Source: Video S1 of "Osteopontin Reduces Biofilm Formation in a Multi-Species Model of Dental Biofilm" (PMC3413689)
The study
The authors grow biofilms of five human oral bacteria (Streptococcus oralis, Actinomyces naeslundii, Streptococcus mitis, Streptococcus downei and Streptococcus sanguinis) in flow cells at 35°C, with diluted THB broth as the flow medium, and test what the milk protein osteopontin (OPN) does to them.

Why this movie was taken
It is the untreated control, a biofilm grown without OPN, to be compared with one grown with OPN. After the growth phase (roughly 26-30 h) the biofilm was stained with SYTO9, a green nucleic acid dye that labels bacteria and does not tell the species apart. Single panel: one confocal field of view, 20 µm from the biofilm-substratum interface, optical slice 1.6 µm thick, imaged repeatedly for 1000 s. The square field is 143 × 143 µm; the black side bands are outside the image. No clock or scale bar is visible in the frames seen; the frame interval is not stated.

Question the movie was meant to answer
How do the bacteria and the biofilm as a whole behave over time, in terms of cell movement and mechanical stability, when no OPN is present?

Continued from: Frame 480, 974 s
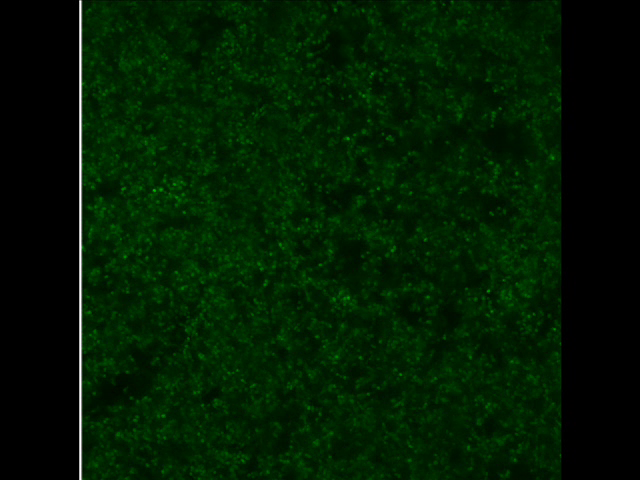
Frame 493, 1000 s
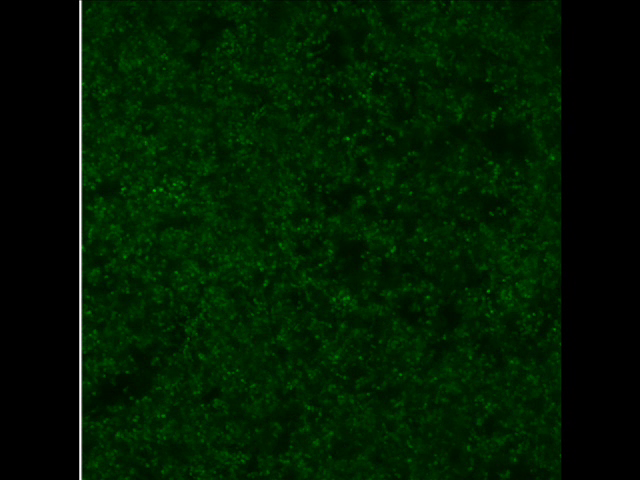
The biofilm did not visibly rearrange in the last 26 s. A slender, branched line of SYTO9-stained cells, probably a chain or a row of adhering cells, runs toward the tight cluster just below the middle of the layer. It keeps its course and branch point, and the brightest cells in the dense left part hold their spacing. Signal falls at most slightly, in cells and haze alike, so bleaching or a fluctuation is enough to explain it.

Without OPN, then, this community behaves as a mechanically stable, solid-like network at 20 µm above the substratum: between successive images, no cell or group I could follow slid past its neighbours, swung or left. Few cells can be followed for the full 1000 s, because most of those first in view have since been replaced in the slice, so the stability is shown link by link through the record. Long-lived or numerous redundant bonds would both explain it, and the movie cannot separate them. It also covers one plane in one biofilm, so loss from the outer surface and failure under stronger shear remain untested.

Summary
Without OPN, this five-species biofilm behaves as a connected, solid-like network. At 20 µm above the substratum, non-swimming bacteria fill most of the plane. From other work, adhesin-receptor contacts and matrix polymers probably link them. From each new image to the next, cells stay in place, and I saw no sliding past neighbours, swinging or detachment. New images arrive only every 25-50 s, and three of the intervals (75-124, 177-226 and 467-516 s) merely hold one image, so they test nothing.

Over minutes, however, cells in the slice are gradually replaced. A little over half of the brightest cells at 0 s can still be matched at 278 s, about a quarter at 467 s, and hardly more than chance by 671 s. The replacement is smooth, occurs all over the field and proceeds in one direction, which best fits a slow shift in depth, probably of a few micrometres in all. The whole field also slides sideways together by about 0.5 µm. The large lower-left void and the paired gaps right of centre persist in reduced or altered form, the gap just right of the middle and the upper-right gap become clearer, and the uppermost gap partly fills. SYTO9 signal declines after 177 s, probably through bleaching; the two earlier jumps, at 51 and 177 s, are abrupt and proportional and probably come from detection.

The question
Without OPN, the bacteria show little movement relative to one another and the biofilm remains mechanically stable on this timescale. The movie answers this clearly for movement in this plane: about 97% of bright cells are found again within half a micrometre after the first 75 s, and neighbouring regions stay in register throughout. In the companion movie of an OPN-grown biofilm, only about half are found again after 50 s, and chains change position, so the same comparison does reveal loose cells. It answers the wider question only partly. Few cells can be followed to 1000 s, the depth shift is unexplained, and flow during imaging is not stated. One plane in one biofilm cannot test shear resistance or surface loss.

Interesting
1. Cells in the slice turn over while neighbours stay in register. The layer may be swelling, settling or growing; hourly doubling below the plane could lift it by about 3 µm in this time. Stage drift could look identical. I am sure of the turnover, but not of its cause. Repeated z-stacks with beads fixed to the substratum would separate these explanations.

2. Voids stay nearly free of stained cells, yet cells at their edges do not visibly sway. Unstained matrix may brace them, or cells outside the slice may hold them. I am confident the main voids persist, but unsure of their contents. Matrix lectins, an extracellular DNA stain and tracer beads could show this; DNase could test whether DNA supports the edges.

3. Neighbouring bacteria differ in brightness and change unequally. The shift in depth probably explains much of this, since some brighten as others fade, but they may also differ in species, nucleic acid content or dye access. Species-specific FISH after imaging, with z-stacks and photobleaching controls, would test this.

